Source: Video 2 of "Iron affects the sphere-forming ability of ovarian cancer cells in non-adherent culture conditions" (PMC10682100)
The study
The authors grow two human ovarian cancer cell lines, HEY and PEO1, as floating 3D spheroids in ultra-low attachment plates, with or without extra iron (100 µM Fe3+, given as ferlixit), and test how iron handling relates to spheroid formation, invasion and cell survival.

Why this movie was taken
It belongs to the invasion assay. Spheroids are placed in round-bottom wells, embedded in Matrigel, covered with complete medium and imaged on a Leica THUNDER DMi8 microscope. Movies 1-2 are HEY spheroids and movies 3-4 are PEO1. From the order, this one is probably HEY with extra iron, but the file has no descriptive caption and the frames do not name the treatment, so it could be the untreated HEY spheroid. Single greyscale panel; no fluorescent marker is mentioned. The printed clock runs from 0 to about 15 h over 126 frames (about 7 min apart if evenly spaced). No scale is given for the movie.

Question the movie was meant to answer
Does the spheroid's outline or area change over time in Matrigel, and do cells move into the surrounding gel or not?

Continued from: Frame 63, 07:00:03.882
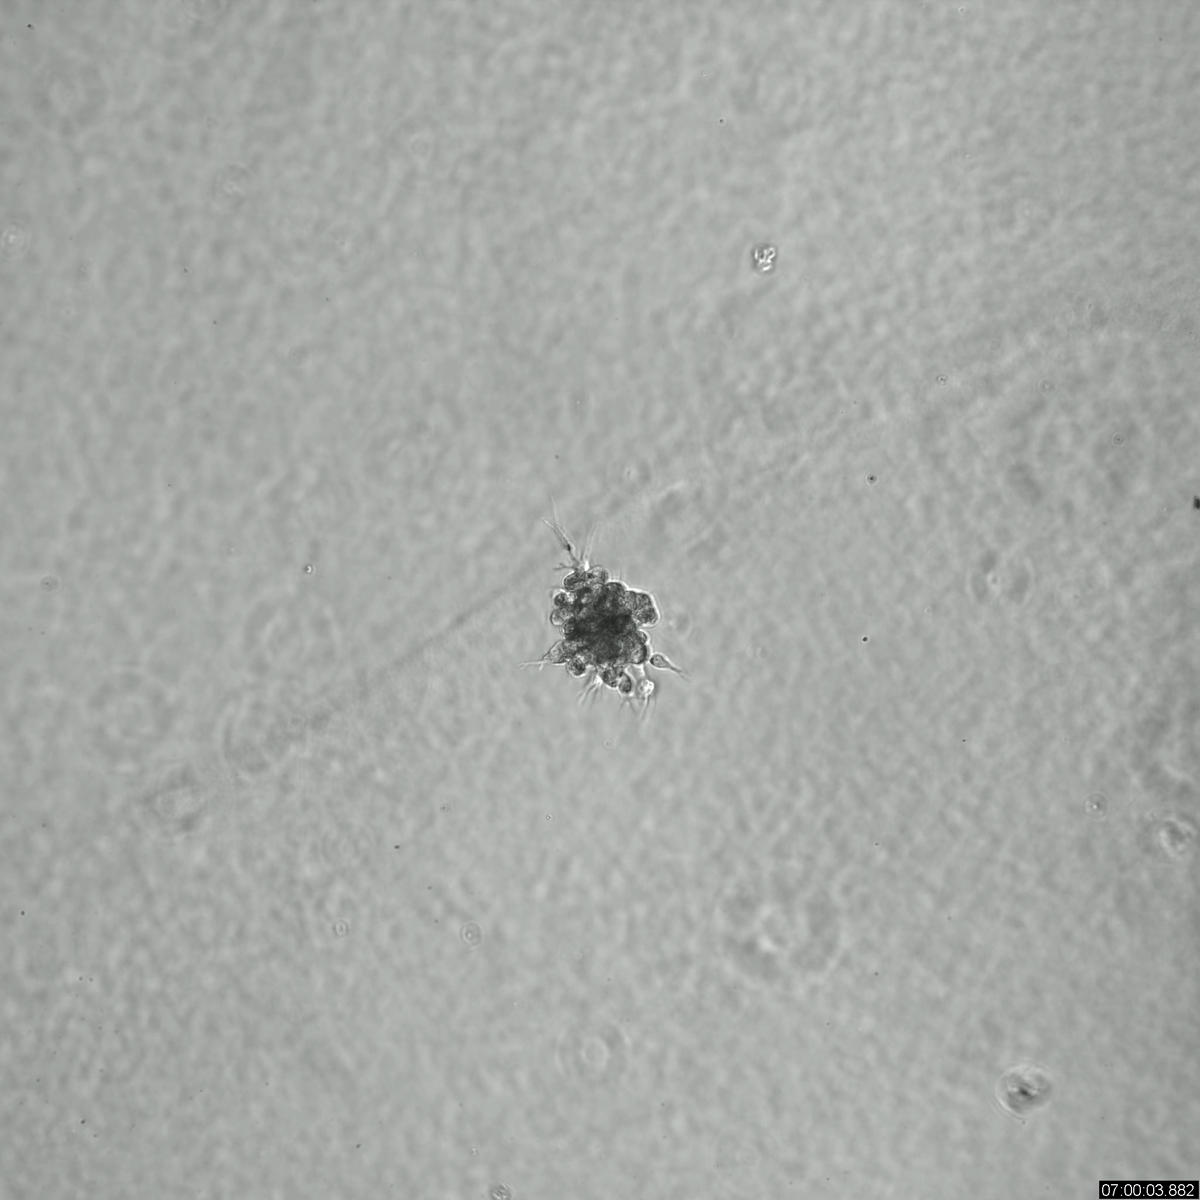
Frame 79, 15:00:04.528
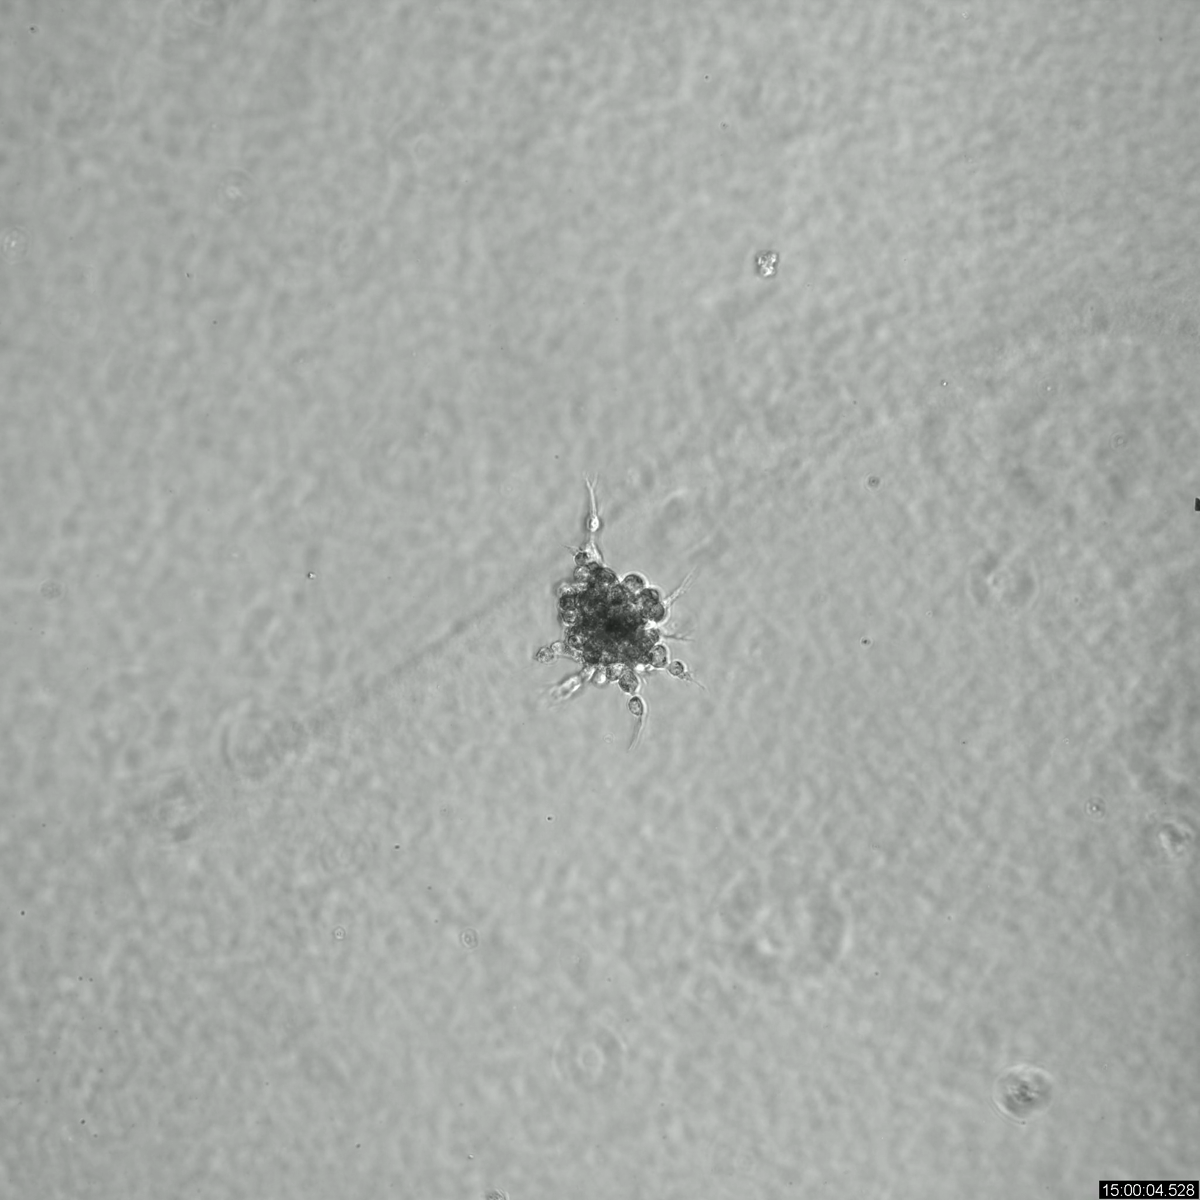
The HEY cluster is now invading on several fronts, with cell bodies following leading processes along the same tracks, mostly still linked to the core. The teardrop cell had drawn back to the rim by about 33.5 h, so the apparent gap at 31 h was probably not true detachment. From 37 h a small body with an outward process stands there again, beyond a rim cell, perhaps the same cell returning.

On the old lobe's side, a process present since about 33 h is loaded by a cell body at 35.5 h, which becomes a teardrop touching a rounded cell behind it and keeps a long front. Beside it, a bright body stretches outward from about 36 h into a thick protrusion.

The wedge cell's forked process swelled in two places at 35 to 35.5 h. Its front then retracted between 36.5 and 37.5 h, leaving two rounded bodies in file: leader and follower, daughters of an unseen division, or cytoplasm gathered into beads. On the opposite side, the branched column shortened to a small rounded cell, while a bright strand beside it carried a spindle-shaped body about three cell widths outward. Integrin traction now holds against retraction for hours on some tracks. New processes also reach from a previously quiet flank, while the core persists.

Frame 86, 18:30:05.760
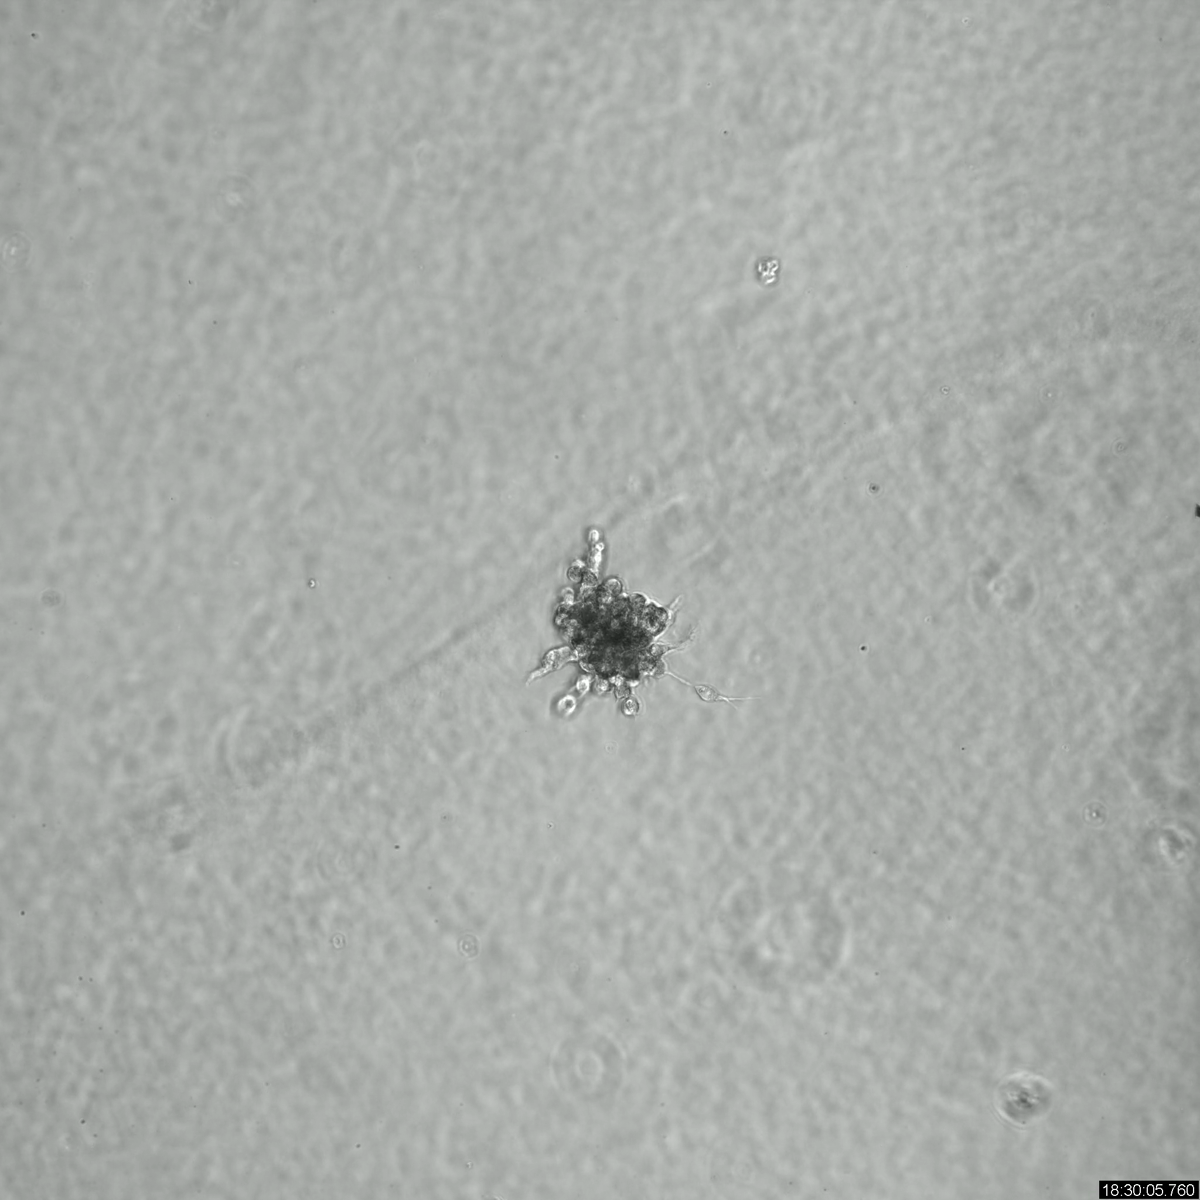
The HEY cluster has now sent out its most advanced cell, while other leaders lose their front processes and round up. The small body with an outward process at 39 h has travelled about two cell widths further by 42.5 h, much of it by 41 h. It became a spindle with a leading process that was already forked from about 40.5 h and a hair-thin tail back to the rim. That polarised shape fits integrin traction at the front and weak rear release. It has not detached; since about 42 h the tail has thickened and the rim cell at its base tapers into it, which favours a stretched cell contact over a retraction fibre.

The teardrop cell on the old lobe's side lost its long process and rounded up in place by 40.5 to 41 h. On the opposite side, the strand's swelling lengthened without gaining much ground, then its forked tip retracted by 41.5 h, leaving a short, thick column of rounded bodies. Another elongated protrusion became a bright, rounded body only within the last half hour. Lost grip or mitotic rounding could explain these; no division is visible. The former Y site has re-extended a tapered process, so invasion remains a cycle of advance and retreat.

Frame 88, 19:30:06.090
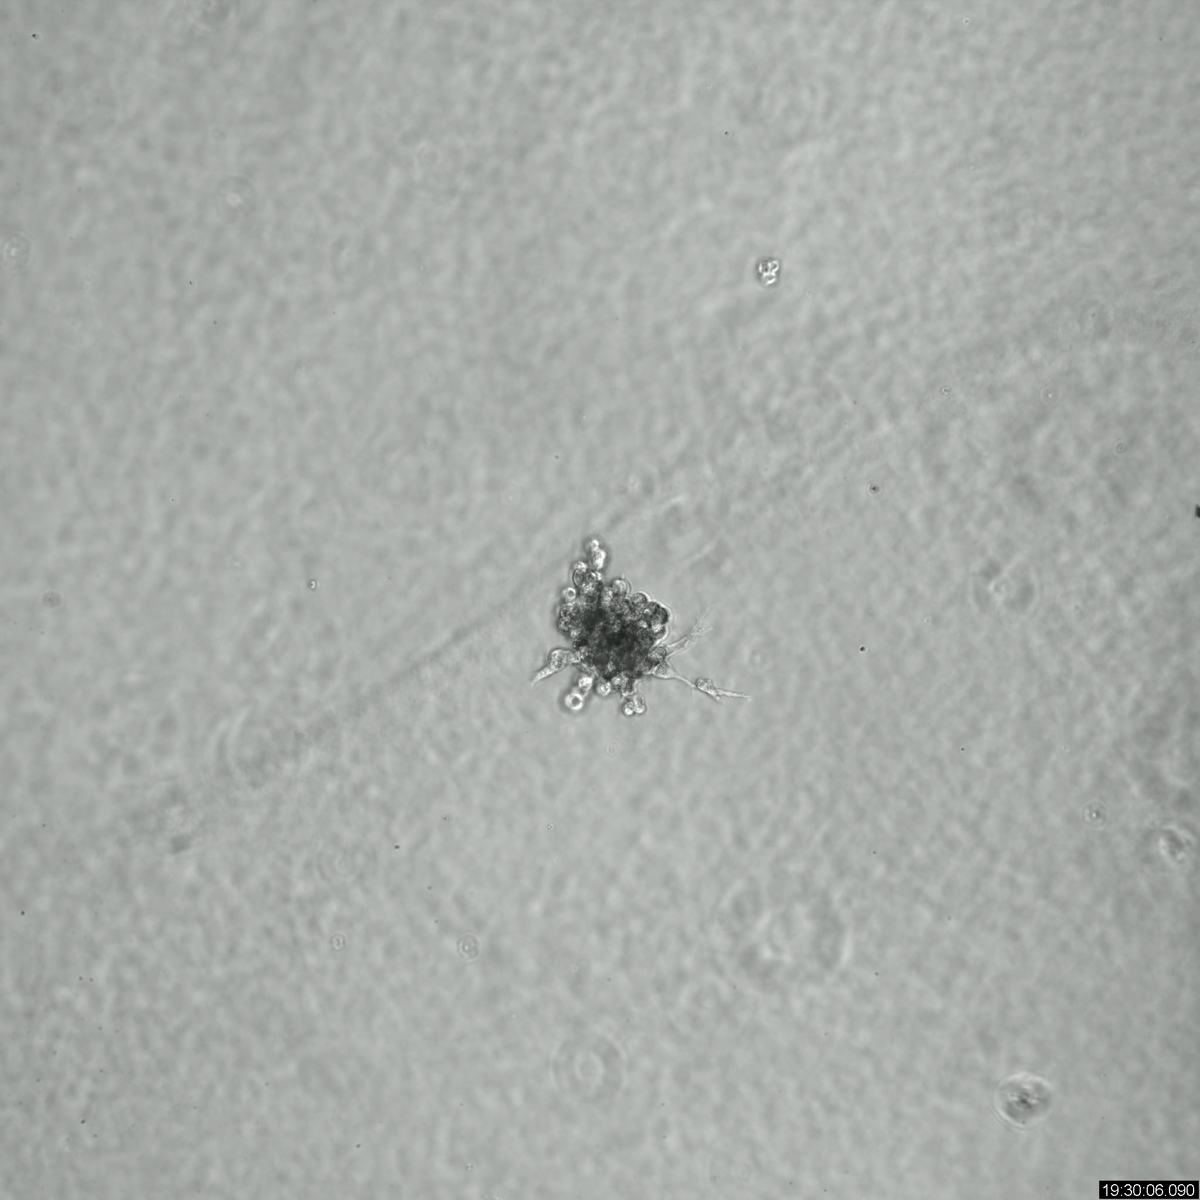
The HEY cluster's most advanced cell has stopped gaining ground, and the cell behind it is being drawn into its track. The leader's front was already forked before 42.5 h; by 43.5 h one arm has thickened into the main process while the other is reduced to a short side branch. The cell body has edged slightly back, so exploration has narrowed rather than begun. The rim cell at the tail's base now tapers into a thicker tail: either the leader is pulling on its neighbour, or a follower is entering the same path.

Next to it, another process has lengthened and its tip has frayed into fine branches, probably actin-driven probing, while a short spike further along the rim has gone. On the opposite side, the strand keeps shortening into rounded bodies.

The cell on the old lobe's side that has been rounded since about 40.5 h broadened at 43 h and is now two-lobed, with lobes of similar size. About 2.5 h of rounding followed by cleavage into two lobes would fit a mitosis; a large bleb is still possible, because no chromosomes are resolved. No cell has clearly detached.

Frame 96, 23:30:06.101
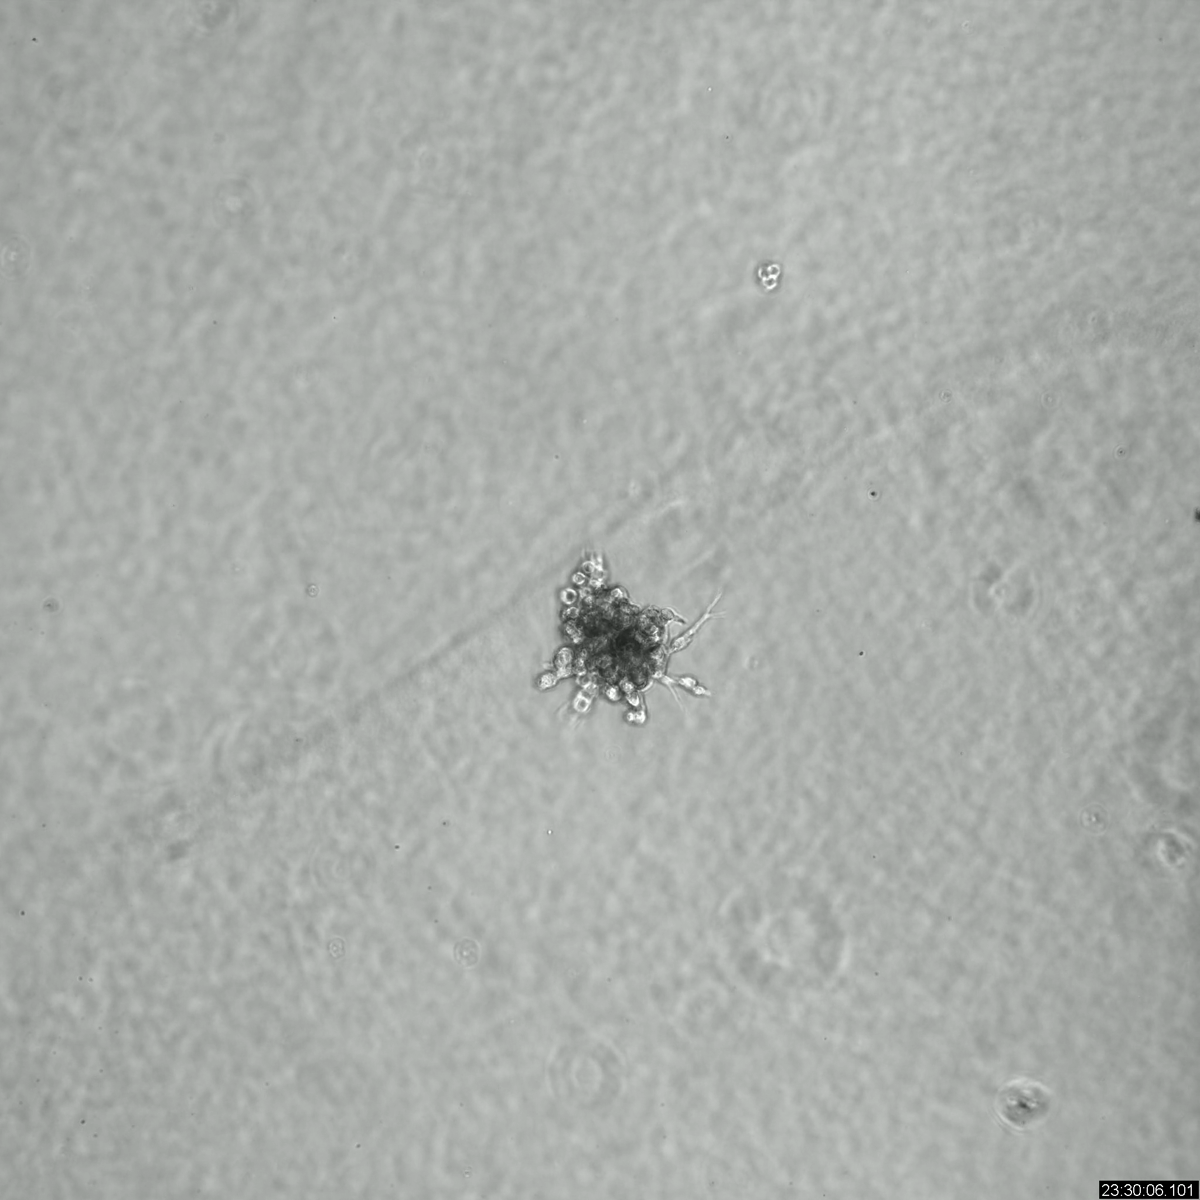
The HEY cluster is handing the lead from one invasion track to another. The former leader has drawn back toward the rim: its front had shortened into one thick process by 44 h, which broke up into swellings at 45 to 45.5 h and by 47.5 h has gathered into a smaller body just ahead of the main one. Because the swellings formed within a shortening process, cytoplasm bunching in one retracting cell is the simplest reading, though a second cell is not excluded. Its integrin grip probably failed against tension along the link, although a fine process near its base shows that probing continues.

On the neighbouring track, the frayed process has become a long, straight, forked strand, and a cell body now sits within its base, consistent with traction pulling cytoplasm outward. The adjacent flank put out a thin spike by about 44.5 h, which has gone, and a separate process from 46 h is now a hook on a rim cell.

At the former Y site, a rounded body has replaced the tapered process. Fine processes have projected from the still shorter opposite strand since about 44 h. The two-lobed cell remains divided after 4 h, making a transient bleb less likely, but division is unproven. No cell has clearly detached.

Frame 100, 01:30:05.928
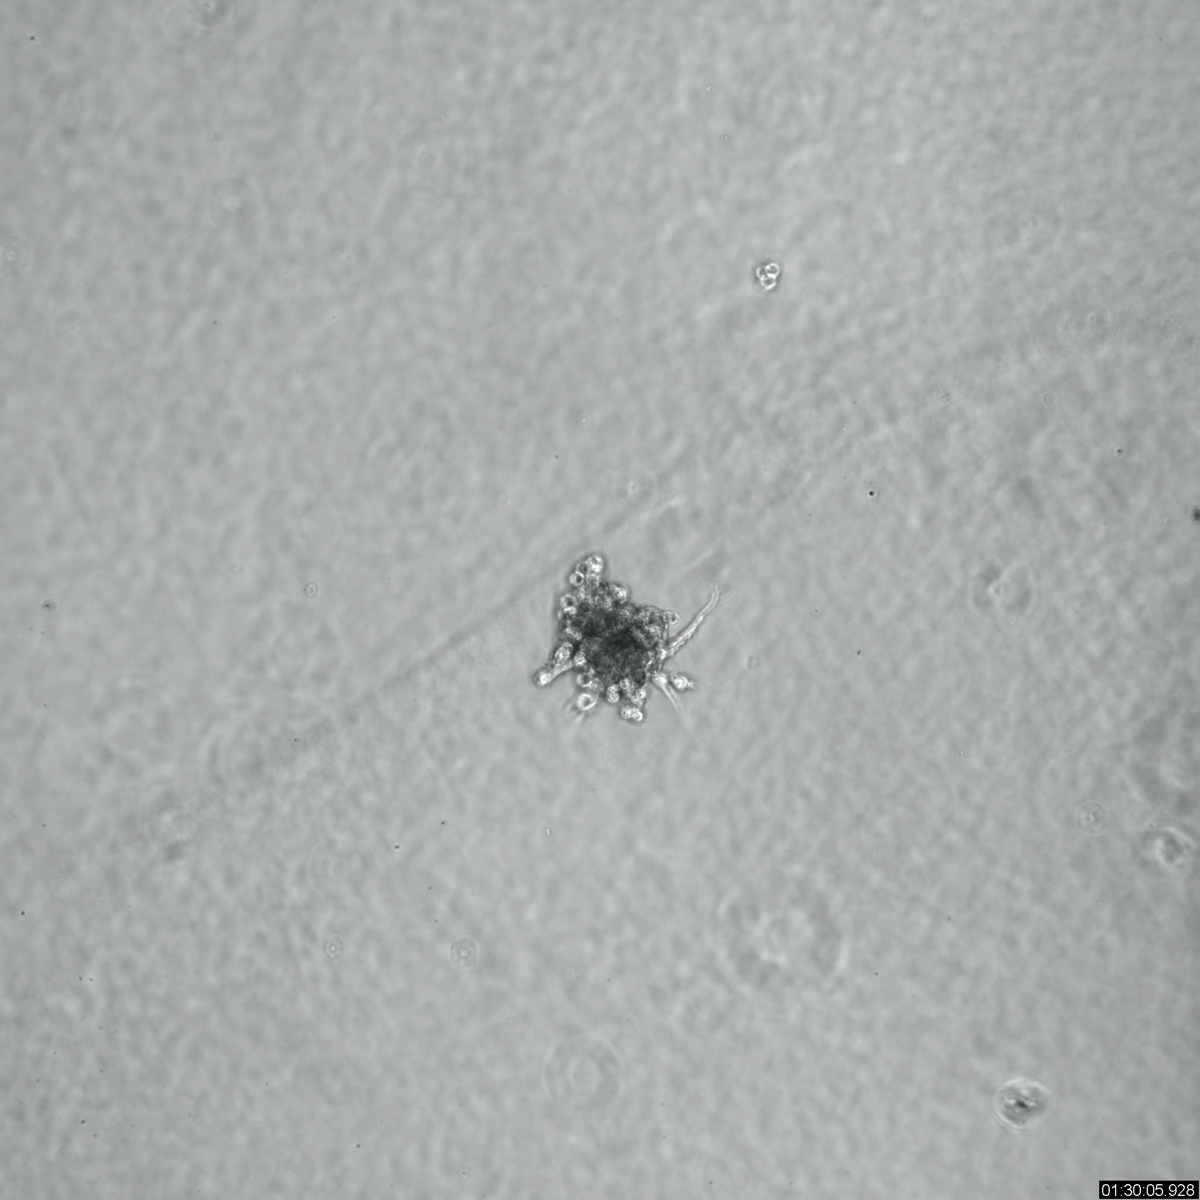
The HEY cluster's new lead cell is loading its body into the track it already holds. Over these 2 h the straight strand's tip has gained little ground, but its outer half has thickened and the bulge at its base has smoothed into a long spindle by 49.5 h. This suggests integrin grip at the front is holding while actomyosin stretches cytoplasm along the strand, although its base remains joined to the core.

Next to it, the former leader's two bodies lay side by side at 48.5 h and have been one rounded body with a short tail since 49 h. That supports a single retracting cell whose swellings have merged, rather than a leader with a follower or two daughters. The fine process beside it now widens from a bright cell body at the rim, so another cell may be taking over there. The hooked rim process was still visible at 49 h and is blunted by 49.5 h. Across the cluster, an outer rounded cell now has a long neck to the core, probably traction against cell-cell adhesion. The fan on the shortened strand has given way to rounded cells, by retraction or loss of focus. The two-lobed cell is unchanged. No cell has clearly detached.

